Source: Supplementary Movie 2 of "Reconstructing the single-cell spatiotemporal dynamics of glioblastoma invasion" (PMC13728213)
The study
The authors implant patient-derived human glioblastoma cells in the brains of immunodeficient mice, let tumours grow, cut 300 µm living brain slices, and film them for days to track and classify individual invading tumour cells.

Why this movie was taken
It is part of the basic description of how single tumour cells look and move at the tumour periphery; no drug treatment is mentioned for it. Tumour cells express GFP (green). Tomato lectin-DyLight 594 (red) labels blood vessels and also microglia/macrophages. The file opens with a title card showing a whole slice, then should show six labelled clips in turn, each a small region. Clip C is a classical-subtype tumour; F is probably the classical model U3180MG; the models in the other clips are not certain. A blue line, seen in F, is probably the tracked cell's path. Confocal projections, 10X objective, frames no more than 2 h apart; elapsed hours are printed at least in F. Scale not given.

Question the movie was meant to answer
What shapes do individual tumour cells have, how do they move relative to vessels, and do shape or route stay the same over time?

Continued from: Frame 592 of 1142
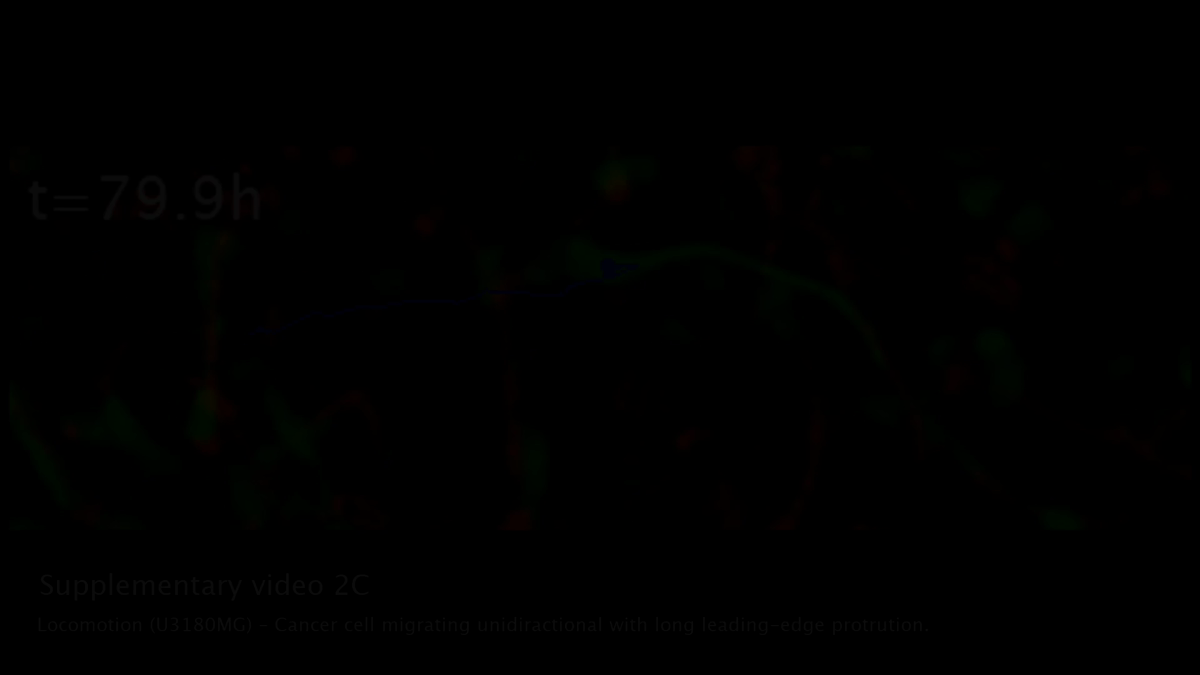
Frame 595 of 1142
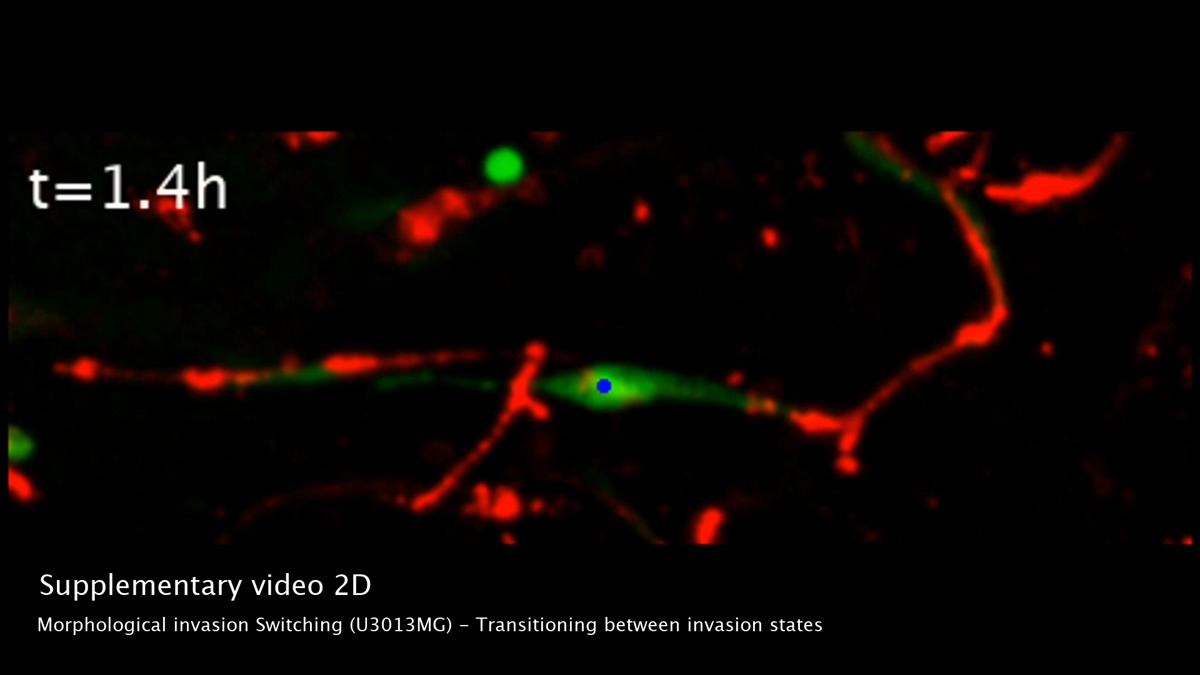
A third U3013MG field opens with the marked glioblastoma cell in a bipolar, vessel-aligned state at 1.4 h, unlike the forked cells seen earlier in this line. Its spindle-shaped body tapers into a process at each end and fills the space between two stretches of capillary, which suggests it is wrapped along the wall. Lectin is faint or missing beneath the body, so the vessel there may be masked, out of depth or already lost. One process tapers toward the next lectin-positive stretch; the thin, interrupted GFP on the other side, beyond a branch point, could be its own process or a neighbour's.

Another tumour cell lies thinly along a curved vessel, while a smooth, bright GFP-positive sphere nearby is probably dividing or dying.

The caption announces switching between invasion states, but no movement is visible yet. With two similar ends, the cell has no clear leading side. If it later branches or leaves the wall, that would show state changing within one cell.

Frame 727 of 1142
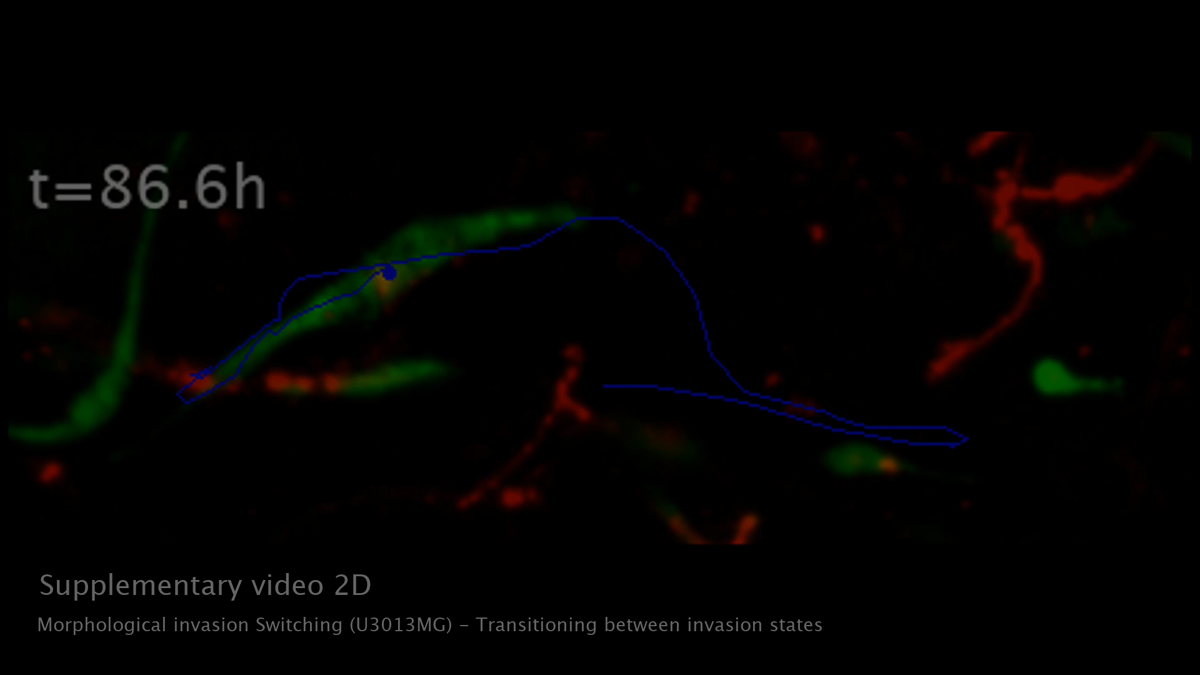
This U3013MG cell changes both shape and route repeatedly, so its invasion state is not fixed. As its leading process reaches a capillary junction, between 2.8 and 4.3 h, the lectin-positive link there vanishes and the remaining capillary ends free. Detachment of a vessel already without flow, or pulling by the cell, could explain this. By 17.0 h the cell is a plump body with one thin process, past the lost junction. From about 20 h it doubles back, then crosses neuropil where no lectin is detectable, with several short processes at 32.7 h and a clear two-pronged front by 46.9 h. At 48.3 h it is a thick spindle touching the far stretch of probably the same vessel line it started on. It straddles that wall at 63.9 h but backs away along its approach path, leaving a thin process across the vessel at 79.5 h. Probably polarity flips as actomyosin traction passes between opposing processes.

Between about 38 and 51 h a dimmer tumour cell travels the same lectin-free bend in the opposite direction. Two cells using one detour suggests a shared guide that carries no label, such as a fibre or a path loosened by the first cell.

A lectin-positive spot travels with the tracked body, possibly internalised lectin, supporting one continuous identity. GFP stayed on the far vessel stretch after the cell first moved away, so that signal was probably a neighbour's. The last dimming is a clip fade.

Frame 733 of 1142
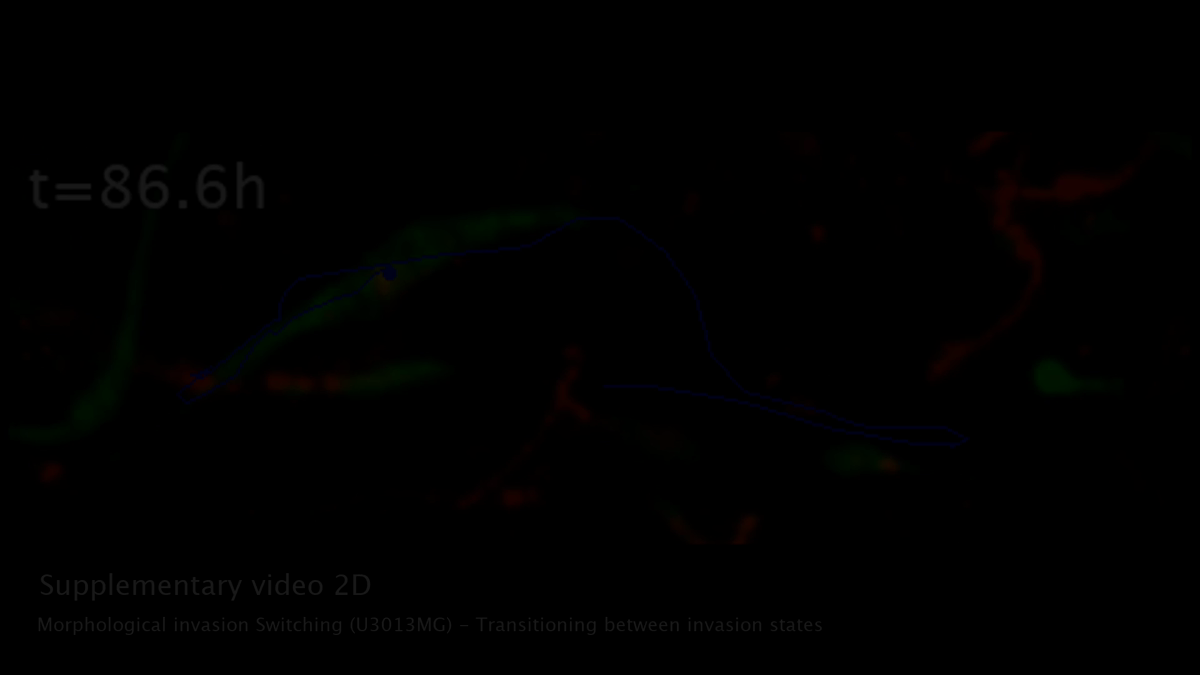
The tissue does not advance here: the clock stays at 86.6 h, and GFP, lectin and text dim together as the clip fades, so no cell is dying or losing its reporter.

The U3013MG cell is last seen as a long bipolar spindle again, but now mostly in open neuropil, with one end tapering to the capillary it backed away from and the other stretching along its earlier path. It began the clip with a similar outline while aligned with a vessel, so a spindle shape alone does not reveal the route. Opposed processes would probably let it reverse by shifting traction from one end to the other, without rebuilding its front, though a single final state cannot show which end will lead.

The capillary at its tapered end appears as separate lectin-positive beads, with another tumour cell in line with them. This could be a regressing vessel, phagocytes along it, or a wall partly out of depth.

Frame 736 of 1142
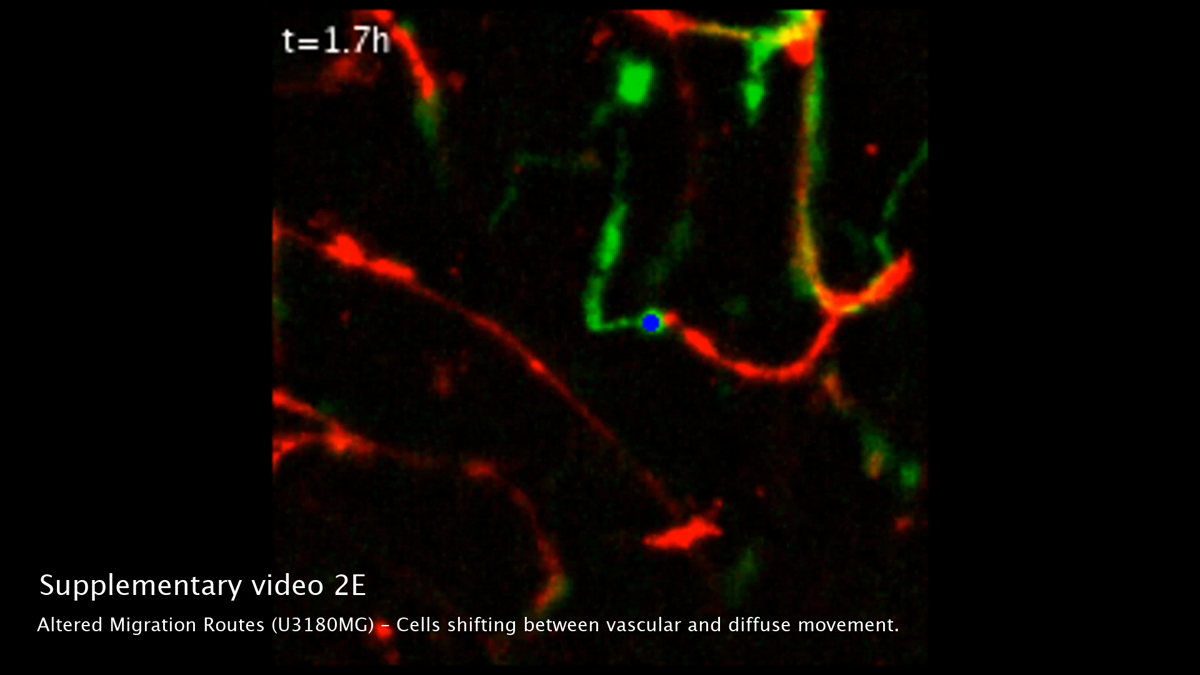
In a new U3180MG field, the marked glioblastoma cell sits where its two possible routes meet, touching the tapering end of a curved capillary and facing open neuropil. At 1.7 h the GFP under the marker is only a small bulb, resting against a lectin-positive spot at the vessel's tip. A thin GFP strand runs the other way, then turns sharply into a thicker, spindle-like segment. That segment may be the real cell body, with the bulb as a foot on the vessel, or it may be a second cell in contact; such a sharp bend hints at an unlabelled guide, perhaps a vessel lacking lectin signal.

Other tumour cells coat a neighbouring capillary down to its branch point, with GFP and lectin overlapping along the wall, while compact cells lie nearby, so this line clearly uses vessels too. No tumour cell body moves between 0.8 and 1.7 h. A spread lectin-positive cell does change outline, probably a microglial cell or macrophage. The caption promises route switching; whether this cell is joining the vessel or leaving it is still open.

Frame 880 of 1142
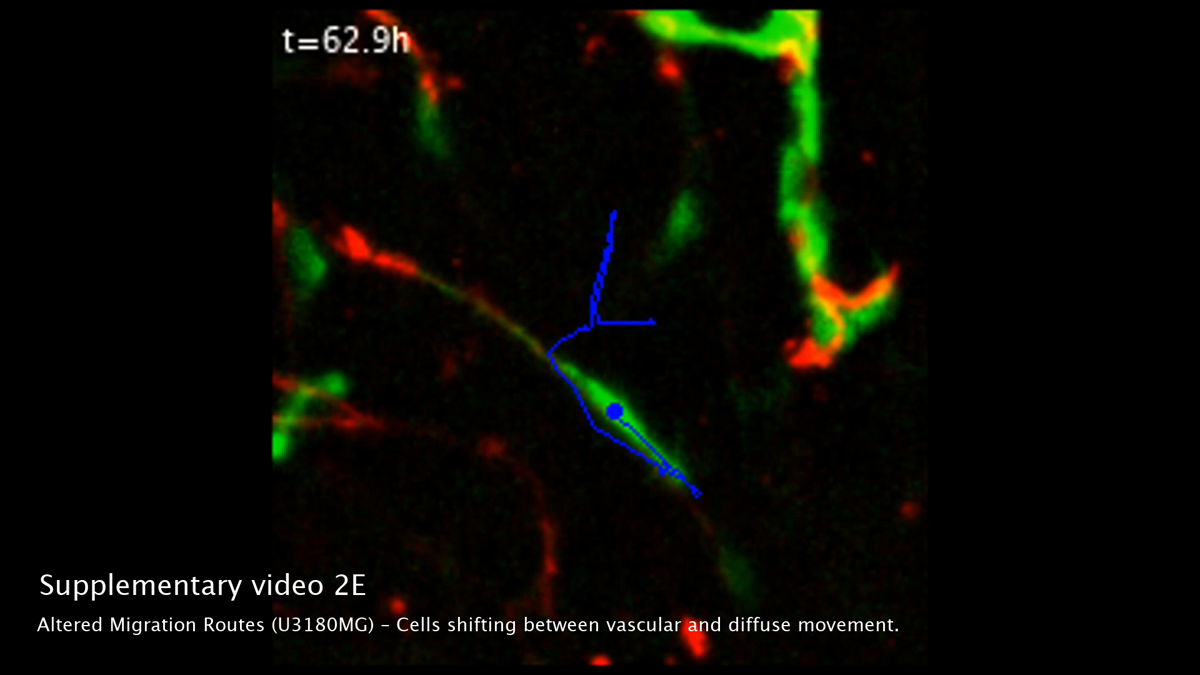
The U3180MG cell answers the open question: it leaves one vessel, crosses the neuropil and joins another. Its foot holds the curved capillary until 6.8 h and is gone by 7.6 h, drawn in along the bent strand; since the thicker segment already lay off the vessel, only a process may have gripped it. The cell retreats until about 14 h and pauses until about 22 h. It then sends a process back the way it came, which turns onto the long capillary by 34.9 h and is laid along the wall before the body arrives, rounded, at 42.5 h. Movement is fastest over the next 10 h, but by 62.9 h the cell has reversed, with a thin process now extending back past its arrival point. Probably the wall offers grip in both directions, and traction shifts between opposite ends.

A separate strand from a round neighbour reaches the first vessel's tip at 32.3 h, so the original strand may have included more than one cell. That capillary's free end, coated by tumour cells, then curls and shortens to a stub beside the branch point, mostly from about 36 to 50 h, as they crowd there. Regression without flow, loss of a tether or tumour-cell pulling could explain this; timing alone cannot decide.

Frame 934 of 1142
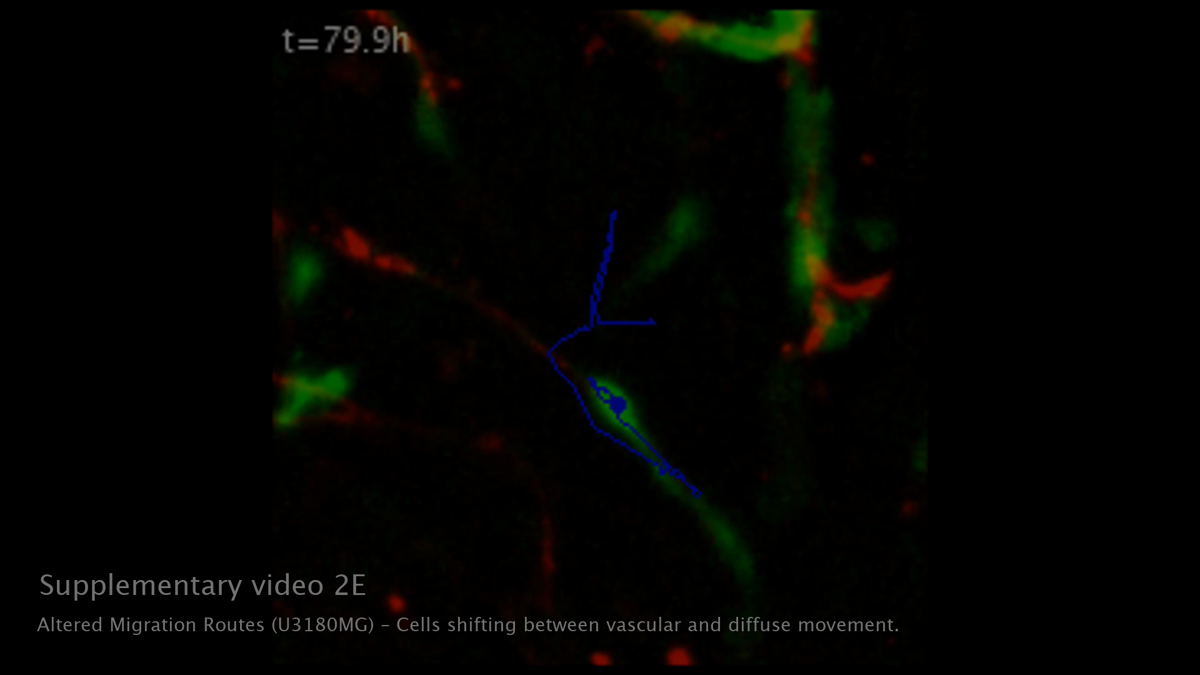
The U3180MG cell reverses polarity again while staying on the same vessel, so the wall sets its path but not its heading. From 62.9 to 74.0 h the body creeps back toward its arrival point, behind a GFP-positive process that brightens along the wall. By 78.2 h that process is gone, exposing a thin lectin-positive vessel beneath, and a thicker process reaches the opposite way as the body starts to follow. Losing one process as the other grows suggests that the two ends compete, with failed grip at one probably letting traction shift to the other. A faint GFP-positive neighbour lay on that side earlier, so it may contribute to the new process.

On the branched capillary, the GFP signal redistributes toward the branch point, and a dim tumour cell appears off one arm by 74.0 h, perhaps leaving it. The stub barely shortens further despite this crowding, which weakens the case for steady tumour-cell pulling. The final dimming is a clip fade.

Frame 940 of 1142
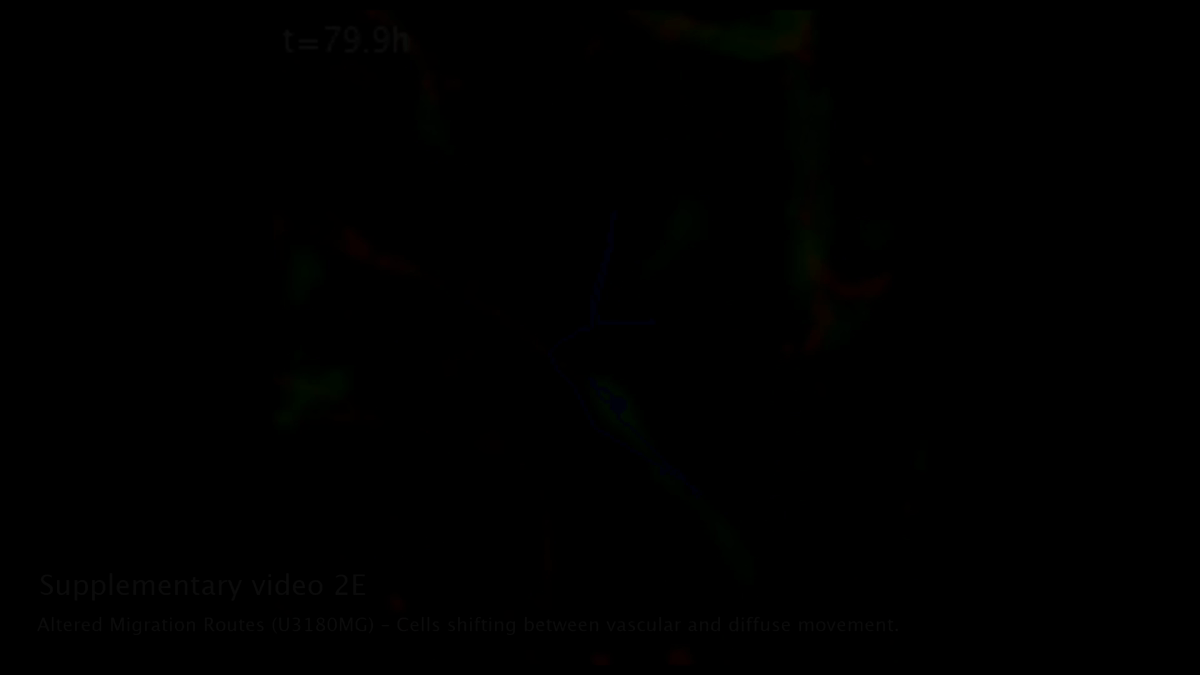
The tissue does not advance here: the clock stays at 79.9 h while GFP, lectin and text dim together as the clip fades, so no cell is dying or losing its reporter.

The U3180MG cell is last seen as a plump body with one dominant process, which reaches beyond the farthest point on the body's own track. The cell is therefore not just retracing its path but probing new ground, although a neighbour may still contribute to the far end. Lectin marks the thin vessel behind the body but is not clear beneath the process, so my claim that the cell stayed on the same vessel rests there on the smooth continuation of the vessel's line. The wall could be masked by GFP, out of depth or lost.

Nearby, a dimmer club-shaped tumour cell lies in open neuropil while others coat the branched capillary, so both routes remain in use within this small region.

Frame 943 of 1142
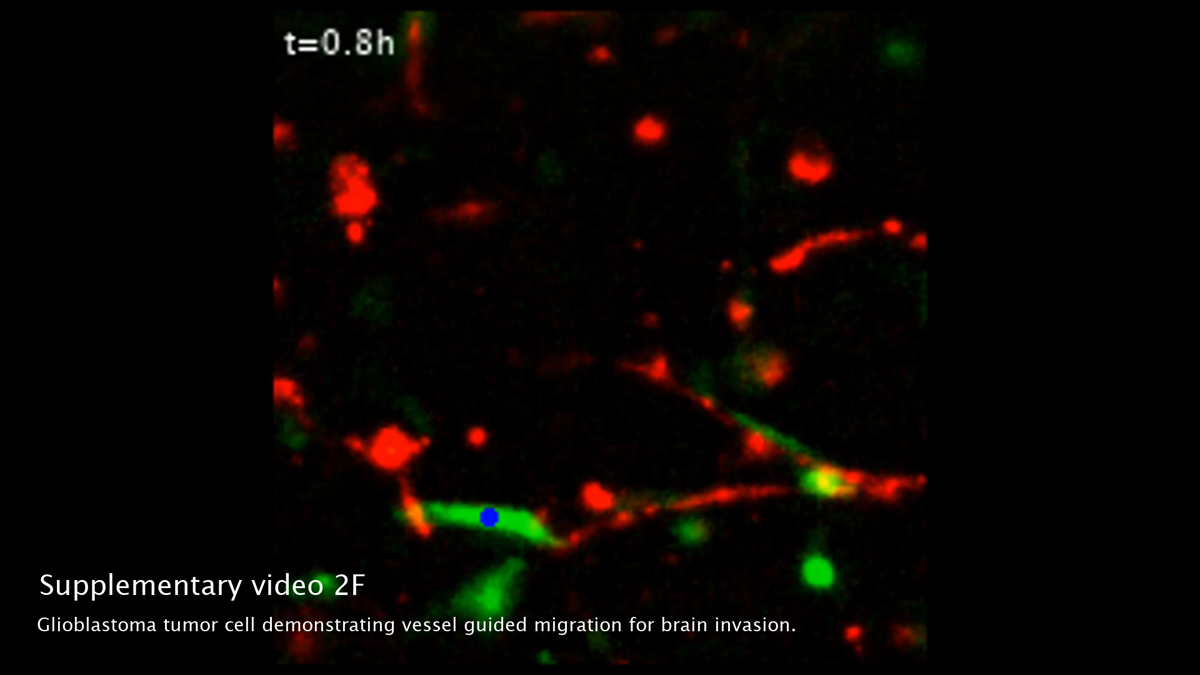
The marked glioblastoma cell in this last field, probably U3180MG although the caption names no line, begins already engaged with the vasculature. At 0.8 h its stout GFP-positive body bridges two lectin-positive stretches, overlapping a short segment at one end and tapering onto a capillary at the other. That capillary runs on to a Y-shaped junction, where another tumour cell probably sits, with a thin GFP process lying along one arm.

Lectin is not clear beneath the marked body, so the cell may mask the wall or span a gap in it; if it moves on, the exposed stretch will help decide. The tapered end may be the leading one, but a single time point cannot show direction.

A large lectin-positive cell with short processes, probably a macrophage or activated microglial cell, sits beside the short segment. Other tumour cells, one club-shaped and one round, lie off the wall, so being near a vessel does not ensure attachment.

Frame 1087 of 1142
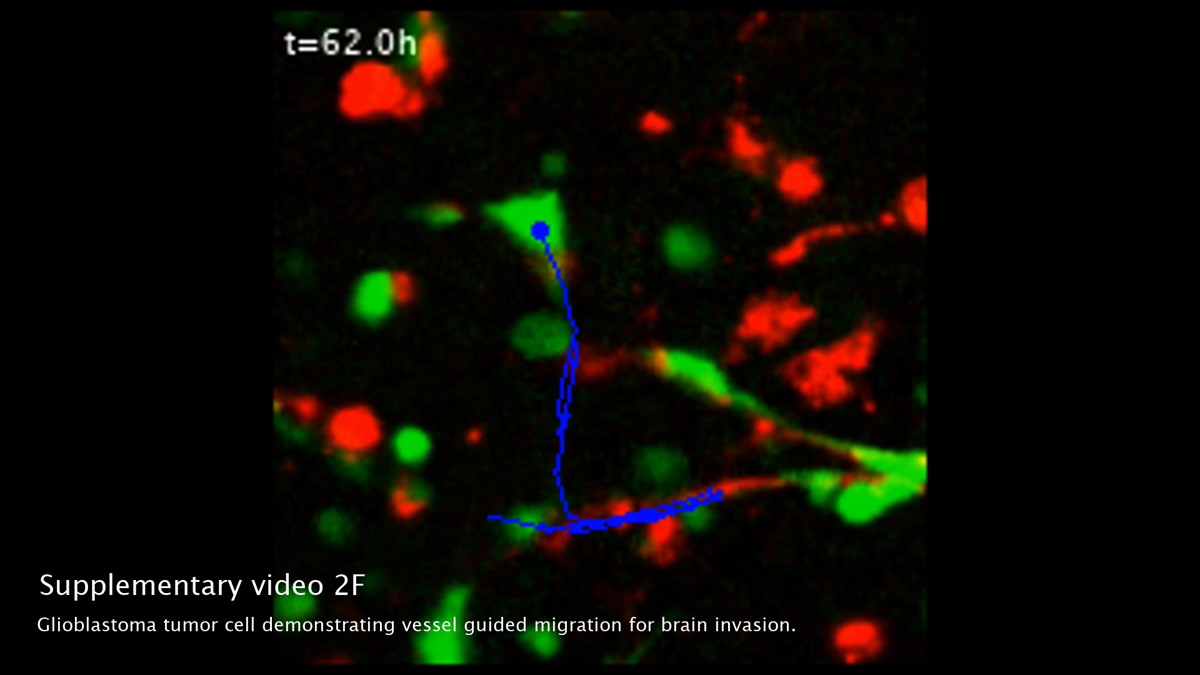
The marked cell uses the capillary as a guide at first, then leaves it along a much fainter lectin-positive strand. By 11.0 h its tapered end has led it along the wall, stretched almost to the junction. It then shuttles back and forth along the same stretch until 31.4 h. At 33.1 h a thin process leaves the wall nearly at right angles, running where a faint lectin strand had already linked the wall to a patch near the free end of the upper vessel arm. By 34.9 h it reaches past that arm, and by 37.4 h the body has swung off the wall behind it. The strand wavers sideways over the hours, so it could be a slack, thin vessel or a phagocyte's process rather than a second fixed wall. The cell rounds up and slips back at 51.9 h, then advances again by 62.0 h as a triangular body near another faint lectin streak. Probably competing fronts on the wall stalled until this side process found grip.

No clear lectin appears where the cell started, so it probably spanned a gap. A dim round GFP-positive cell beside the later track makes division possible, but none is seen.

Another tumour cell slides along the upper arm to its tip, then stretches back; others gather at the junction. Nearby lectin-positive cells become larger and irregular, probably activated phagocytes.

